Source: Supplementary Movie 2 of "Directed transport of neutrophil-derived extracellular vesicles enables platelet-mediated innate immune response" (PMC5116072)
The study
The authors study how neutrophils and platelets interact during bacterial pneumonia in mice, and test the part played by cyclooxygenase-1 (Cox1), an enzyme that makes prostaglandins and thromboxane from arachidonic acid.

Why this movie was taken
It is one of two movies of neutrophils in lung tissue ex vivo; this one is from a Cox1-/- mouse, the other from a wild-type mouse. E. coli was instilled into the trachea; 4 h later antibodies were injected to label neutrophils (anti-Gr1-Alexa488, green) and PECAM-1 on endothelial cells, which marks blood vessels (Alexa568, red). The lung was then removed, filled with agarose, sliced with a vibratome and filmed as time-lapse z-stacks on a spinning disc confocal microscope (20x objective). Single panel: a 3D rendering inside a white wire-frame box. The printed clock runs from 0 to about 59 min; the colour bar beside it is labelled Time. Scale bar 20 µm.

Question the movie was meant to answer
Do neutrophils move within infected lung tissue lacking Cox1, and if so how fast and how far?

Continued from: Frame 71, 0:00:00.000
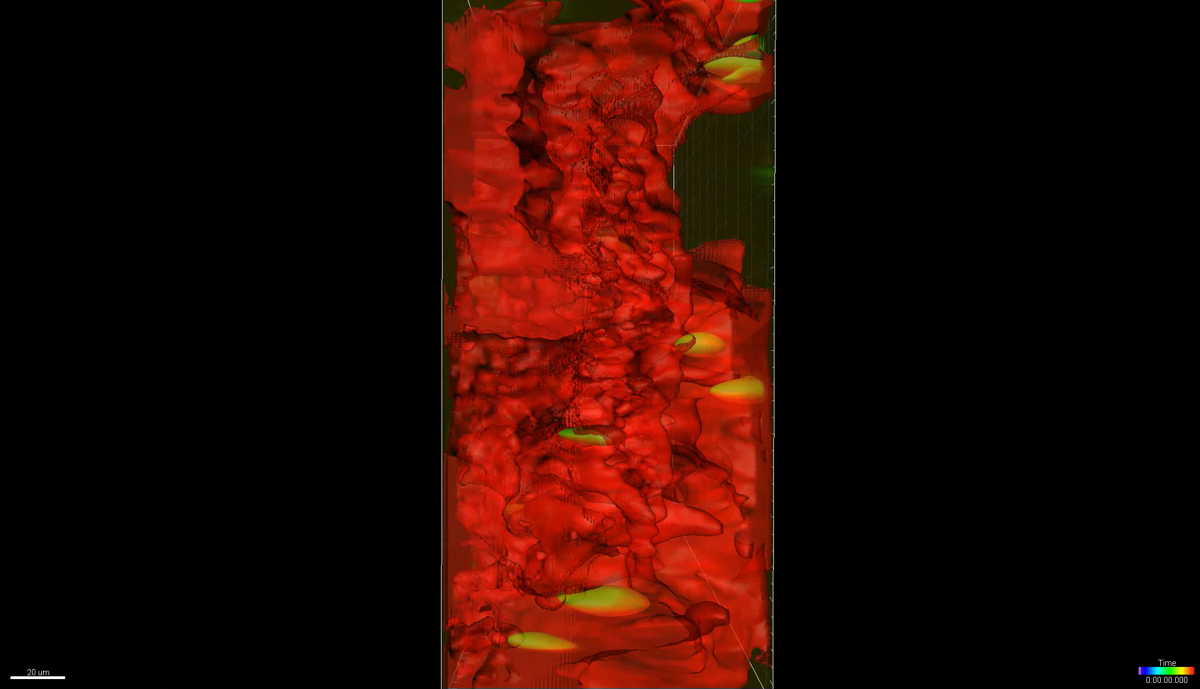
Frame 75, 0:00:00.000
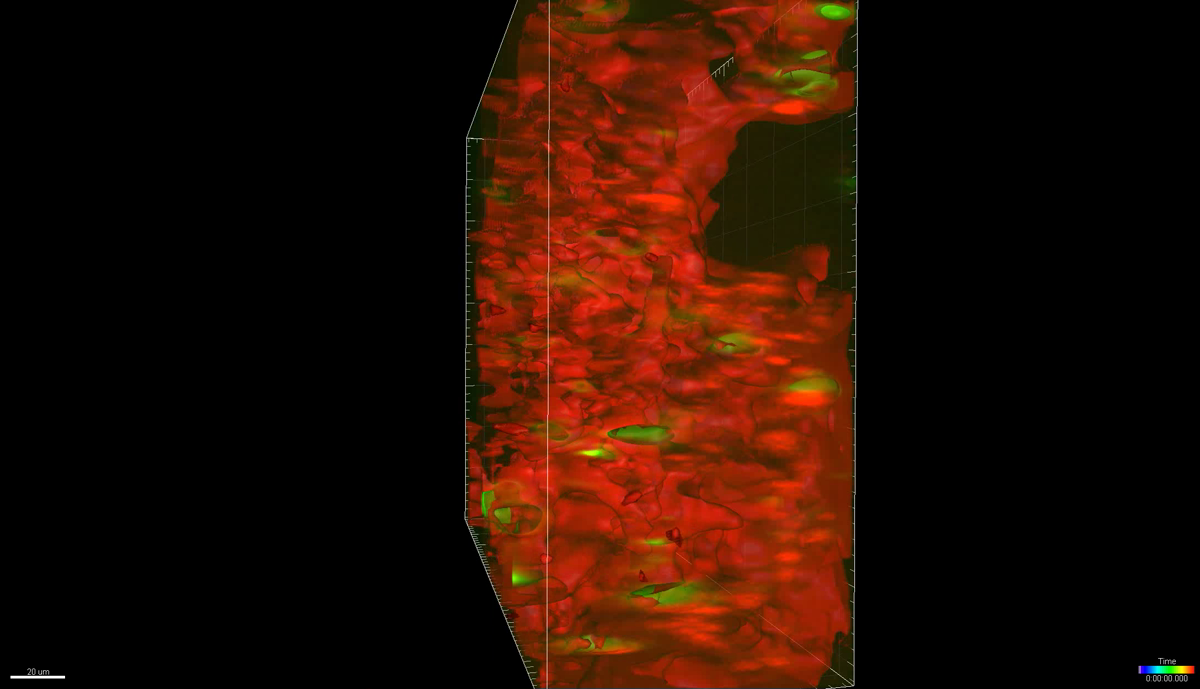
No biological time has passed: the clock is still at zero, so Cox1-deficient neutrophils remain untested for motility. The display now reveals fluorescence within the capillary bed that smooth, opaque endothelial surfaces had hidden, and PECAM-1 looks patchier, as expected for many thin-walled capillaries blurred together in depth.

More Gr1 signal appears among the vessels; its sudden appearance is not recruitment. A small intense spot in line with the mid-bed neutrophil sits at the height of the isolated cell, so it is probably that cell seen through the bed rather than a fragment or a smaller Gr1-positive cell beside its apparent neighbour. Some bodies at the newly exposed flank have flat sides, probably because the imaged volume cuts through them.

The mid-bed neutrophil loses its covering ledge as the view turns, so I would weaken that ledge as evidence of nestling. A neutrophil on the opposite flank lines up with a strong PECAM-1 patch, compatible with endothelial contact, but this side view cannot exclude overlap.

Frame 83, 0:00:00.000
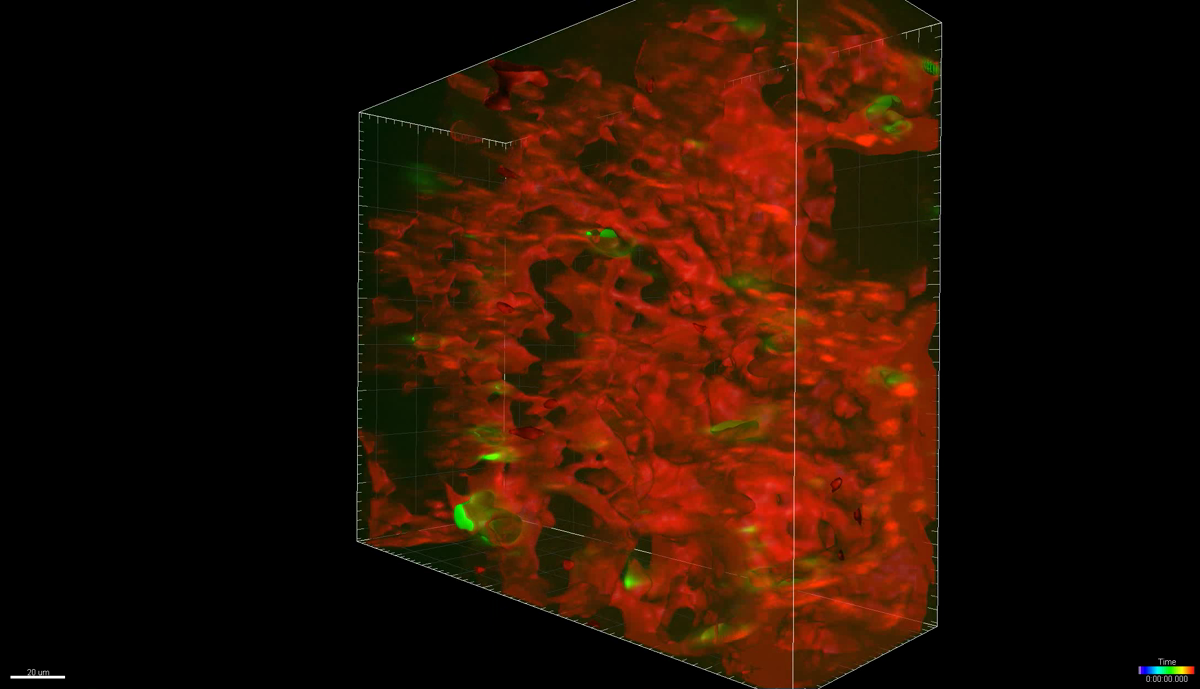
No biological time has passed: the clock remains at zero, so this turn again tests where neutrophils sit in the alveolar wall, not whether they crawl without Cox1. As the capillary bed turns away from edge-on, its apparently solid PECAM-1 mass opens into linked segments around gaps and deeper recesses, consistent with capillary-wrapped walls bordering airspaces. A neutrophil emerges along the rim of one large recess, a plausible place for a cell in or on an alveolar wall, though the view cannot show whether it has left the blood.

The small intense Gr1 spot swings far from the mid-bed neutrophil and toward the lobed body's side of the bed, as the isolated cell should, which strengthens that identification; the two had only been aligned. By contrast, the opposite-flank neutrophil keeps its strong PECAM-1 patch beside it throughout the turn, strengthening the case for real closeness to endothelium. Two Gr1-positive bodies at the lower margin also stay together, making them likely neighbours.

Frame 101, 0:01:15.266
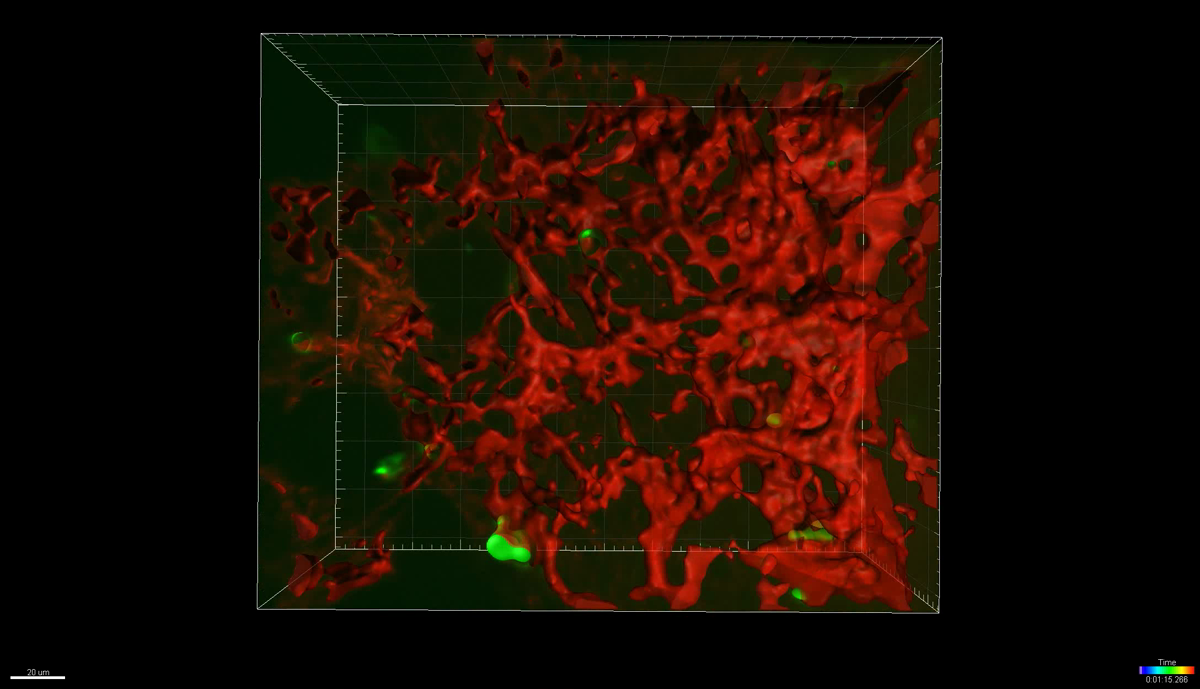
Biological time has finally begun, with 75 seconds elapsed, but I see no convincing crawling by these Cox1-deficient neutrophils. The lobed cell at the lower edge, the isolated cell beyond the bed and the upper-bed cell keep nearly the same places among the PECAM-1-positive capillaries, and any small offsets fit the final turn of the view. Elsewhere, actively crawling neutrophils commonly cover several micrometres per minute, so fast migration would probably have begun to show. Slow or intermittent movement needs longer.

Endothelium becomes opaque again in the display, hiding the opposite-flank neutrophil and a bright Gr1 spot near the lower margin, so their loss is not evidence of departure. That neutrophil stayed bordered by PECAM-1 until then, consistent with endothelial contact.

Face-on, the capillary honeycomb sharpens around wide probable airspaces, and several neutrophils look compact. Their earlier elongation was therefore mostly depth blur. The lobed cell keeps its outline, leaving open whether it is one cell or two.

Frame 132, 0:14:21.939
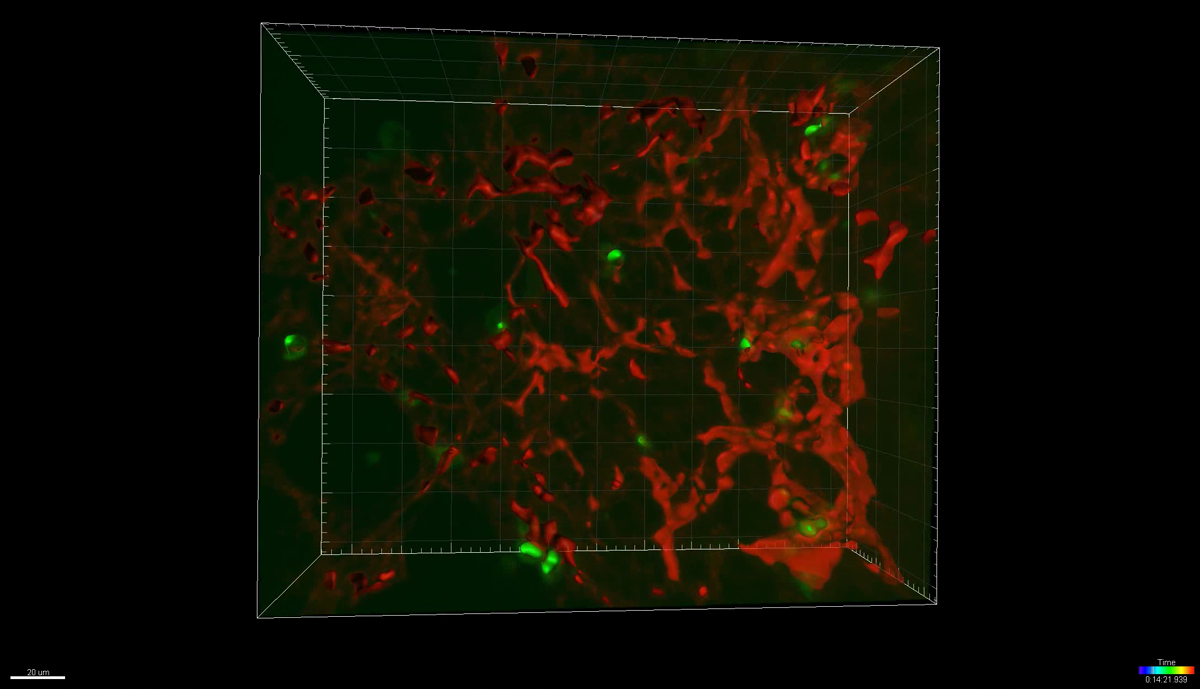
Without Cox1, several neutrophils move through the tissue in these minutes, one fast and others slowly. The isolated cell beyond the capillary bed, elongated at the start, holds near its place until about 2 min, then appears about 19 µm farther from the bed a minute later and another 19 µm on by about 5 min. That is roughly 40 µm in 4 min, near 10 µm/min, if it is one cell throughout. It is missing from one volume between sightings and is then lost, so the link is a guess; Gr1 haze at the edge of the imaged volume along the same line may be the cell leaving.

The upper-bed cell crawls about 10 µm past capillary segments that hardly move, near 0.8 µm/min. The dim lower-bed cell stays put until about 10 min, then travels roughly 8 µm toward the end of a thick vessel segment. The opposite-flank cell shifts 5-8 µm against endothelium, less certainly because the view tilts. The marginal cell and the one at the edge of the dense bed hold still.

The lower-edge body now shows several lobes, favouring a cluster, though a changing cell outline is possible. PECAM-1 becomes sparse within minutes, probably through bleaching rather than vessel loss. Cells newly clear in the bed, including a bright one near the lower margin that drops in and out between volumes, are therefore unmasked rather than recruited.

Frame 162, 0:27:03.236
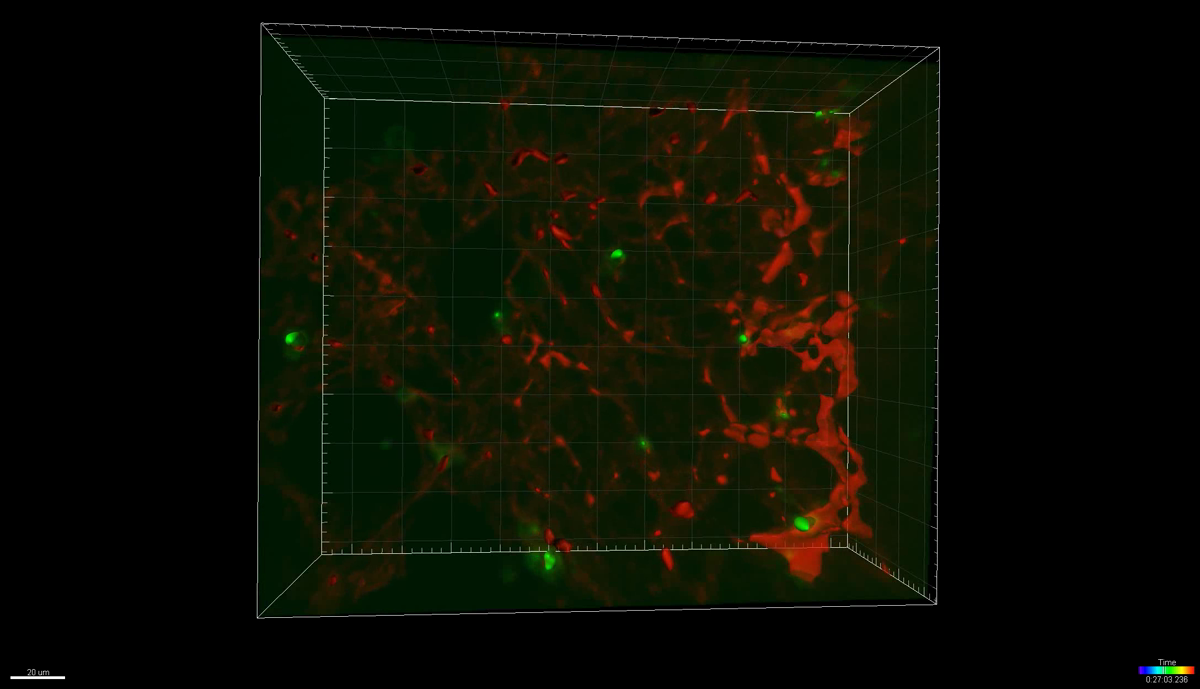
Most of these Cox1-deficient neutrophils hold their places for nearly 13 minutes, so they are probably adherent, confined in narrow capillaries or no longer being stimulated to move. The upper-bed cell, which had been crawling, comes to rest within the first minute or two. The dim lower-bed cell covers a last 2-3 µm and stops at the end of the thick vessel segment. The cell at the edge of the dense bed and the marginal cell opposite shift by only a few micrometres, about what slow tissue drift could produce.

The neutrophil in the bed's upper corner creeps about 5 µm, roughly 0.4 µm/min, while endothelium beside it moves only about 1 µm, so most of that is probably its own slow crawling, though a change of shape or depth could mimic it. No tracked cell repeats the isolated cell's apparent fast run.

The lower-edge cluster loses one bright lobe late on, leaving diffuse Gr1 signal there. Departure of one neutrophil, movement out of depth or fading could each explain that. The lower-corner neutrophil changes gradually from a dim ring to a compact bright body without travelling, more likely unmasking or depth drift than activation. PECAM-1 keeps fading while the remaining vessel segments hold their positions, consistent with continued bleaching rather than capillary loss.

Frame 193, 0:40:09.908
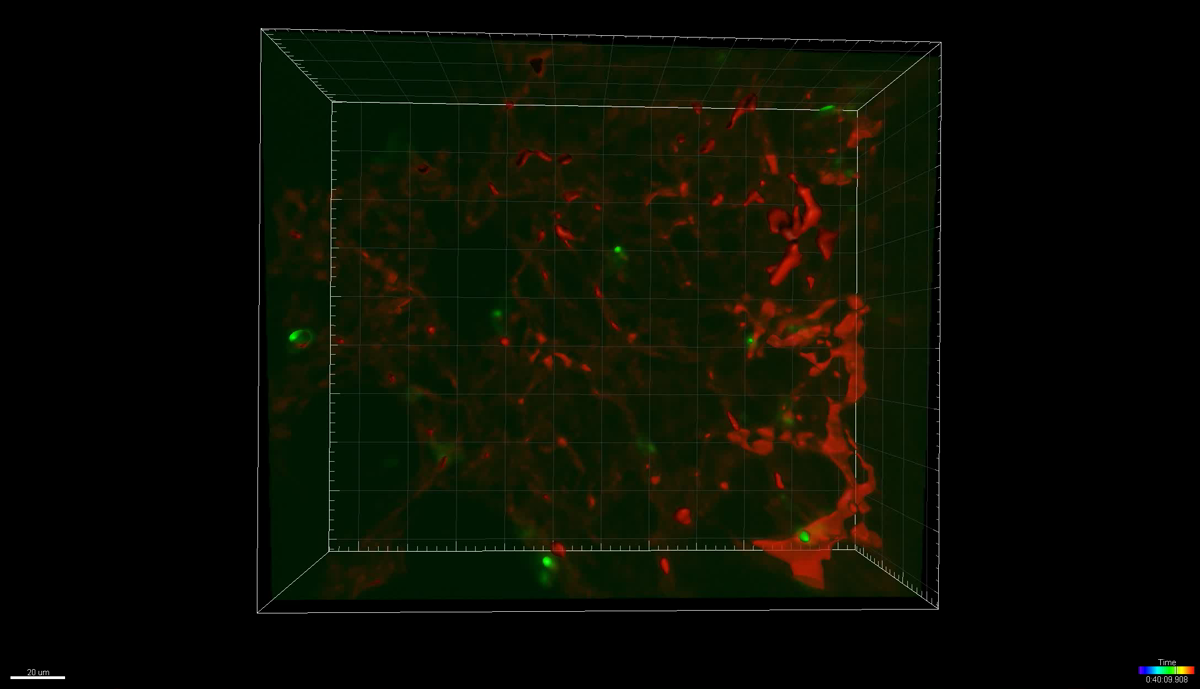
These Cox1-deficient neutrophils remain essentially in place for another 13 minutes, fitting cells that are adherent, confined or not being prompted to crawl. The upper-bed cell, the one at the edge of the dense bed and the marginal cell opposite shift by only a few micrometres. The lower-corner neutrophil shifts by about 5 µm, but neighbouring endothelium moves much of that distance with it, so little independent movement is left. The single fast run still has no second example.

The lower-edge cluster keeps remodelling on the spot: its Gr1-positive lobes merge, split and fade before leaving one compact spot over diffuse signal. Because lobes reappear after one was lost, I would drop departure of a neutrophil as a favoured explanation; shape change or small movements in depth fit better, though noisy rendering could contribute.

Several neutrophils shrink or dim where they sit, more consistent with label fading or depth drift than cell death. The PECAM-1 signal, by contrast, has nearly levelled off, and its faint remaining courses keep their positions, so the capillaries are still there. Slow tissue access to chemoattractant or declining slice health could also limit motility, and without the wild-type movie this stillness cannot be attributed to Cox1 loss.

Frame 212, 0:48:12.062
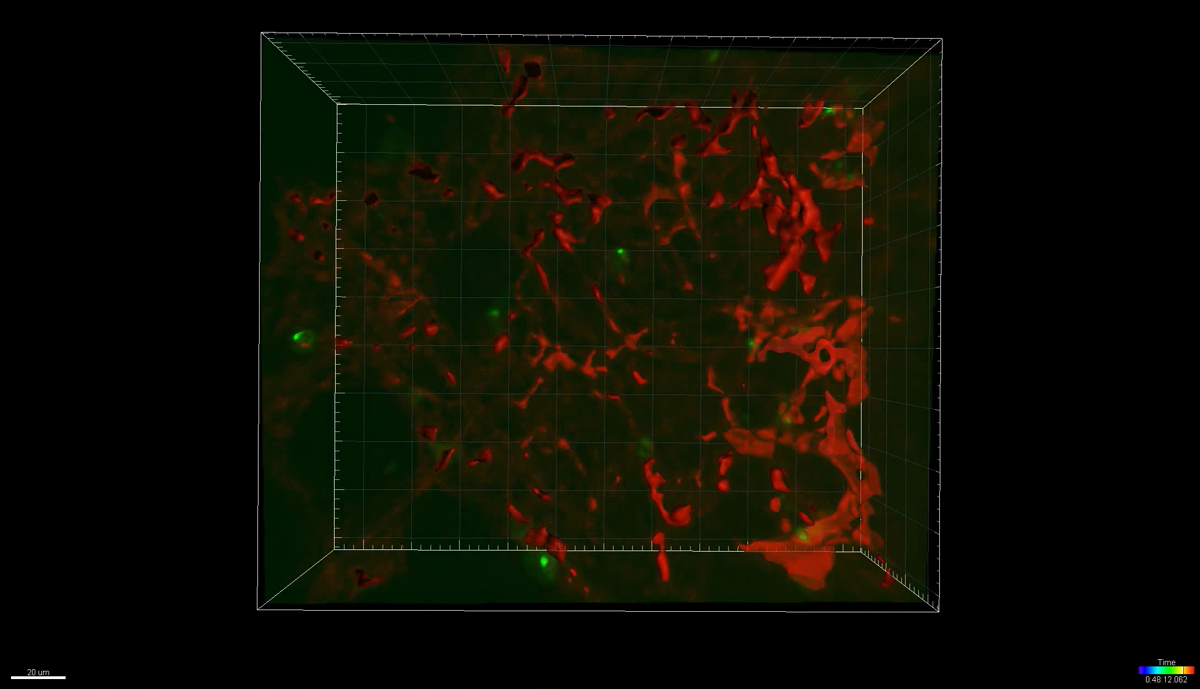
Without Cox1, the neutrophils that can be followed stay anchored for another eight minutes. The upper-bed cell, the marginal cell, the cell at the edge of the dense bed and the compact spot left from the lower-edge cluster each move no more than about 1-2 µm, which a slight tilt of the view could produce. They are probably adherent, confined or unstimulated, and the early fast run remains unmatched.

The lower-corner neutrophil dims in place over the last few minutes without leaving the endothelium it overlaps; a shift in depth, overlying vessel signal or fading label would explain this better than departure.

PECAM-1-positive segments reappear across the bed within about the last minute, joining spots along capillary courses seen earlier. New vessels cannot form that fast and bleached dye does not normally recover, so a change in detection, focus or rendering is the likelier cause. It shows that the capillaries persisted while their signal was too weak to display; the slow fading of the first half hour can still be bleaching.

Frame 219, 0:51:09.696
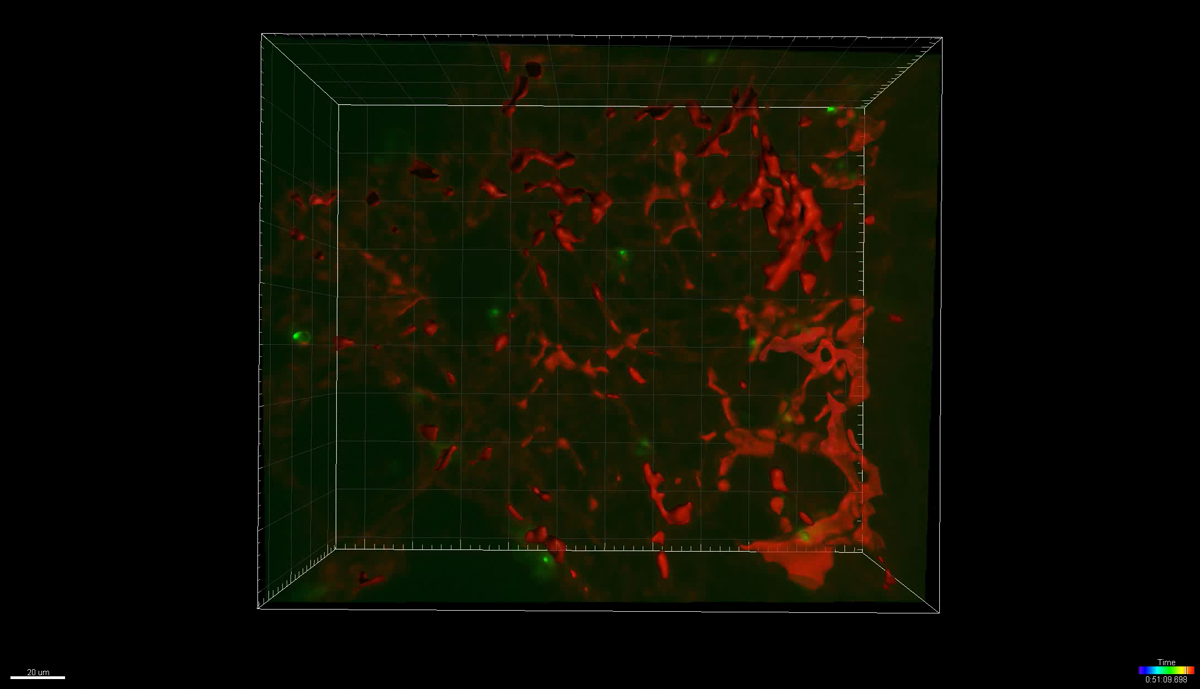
The Cox1-deficient neutrophils stay anchored for three more minutes: the upper-bed cell, the marginal cell and the compact spot at the lower edge each shift by only about 1 µm. Adhesion, confinement or lack of a stimulus still fit, and the early fast run stays unmatched.

The capillary bed is still there. Its PECAM-1-positive honeycomb comes back almost throughout, with vessels continuous around the same openings, then drops to the same sparse fragments as before. Endothelium cannot dissolve and rebuild on that timescale, and space without tissue brightens in the same minutes, so the whole PECAM-1 channel was probably boosted by illumination or detection. A brief boost on top of a faded label explains this, so it does not argue against bleaching as the cause of the earlier slow thinning.

While the network shows, the dim neutrophil in the lower bed lines up with the end of the thick vessel segment where it had come to rest earlier. Its seemingly free position was therefore misleading, although contact is unproven. The lower-edge spot blurs, sharpens and dims in place, so its brightness is a poor guide to cell state.

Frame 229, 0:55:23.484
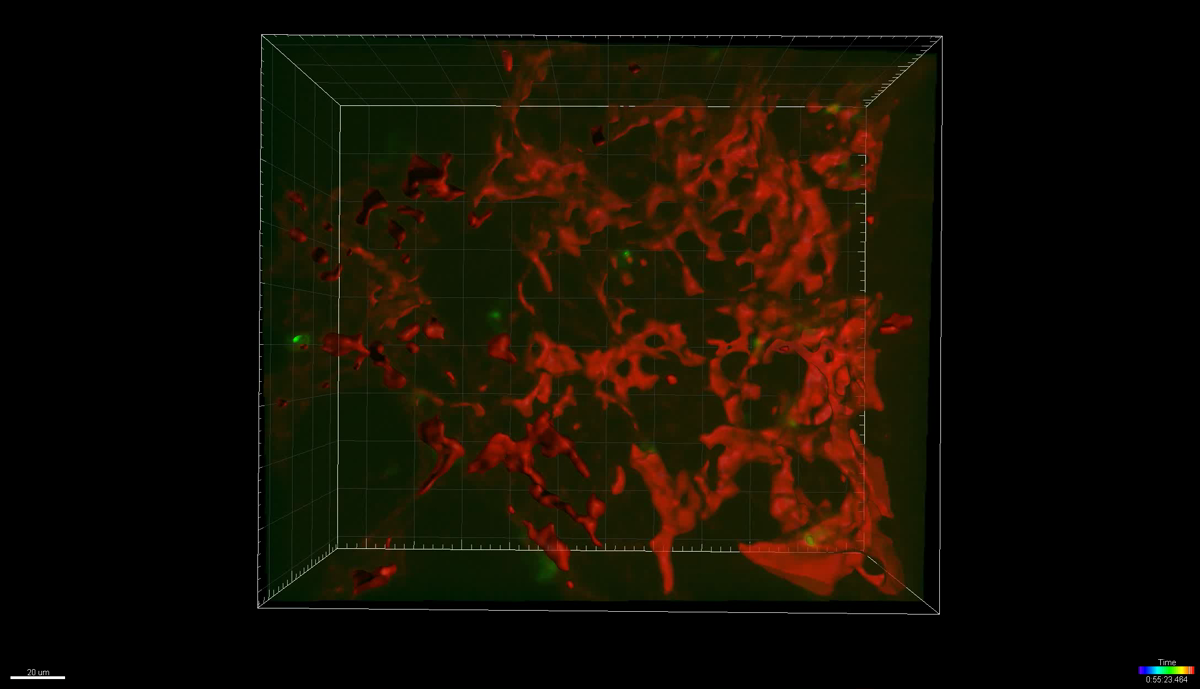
Without Cox1, the neutrophils stay anchored for another four minutes. The upper-bed cell, the marginal cell and the one at the edge of the dense bed each shift by only about 1-2 µm in much the same direction. That fits slight drift or tilt better than crawling, and the early fast run still has no match.

The PECAM-1 network stays sparse for most of this time, then fills in within about the last minute, its segments rejoining around the same openings. This second return again fits intact endothelium with fluctuating detection, not vessel regrowth.

With the capillaries visible, the dim lower-bed neutrophil again lies at the end of the thick vessel segment. Its repeated position makes a stable place near endothelium more likely, though depth and contact remain unresolved. The compact lower-edge spot fades, sharpens and becomes diffuse again without travelling, so neither departure nor a change in cell state can be inferred.

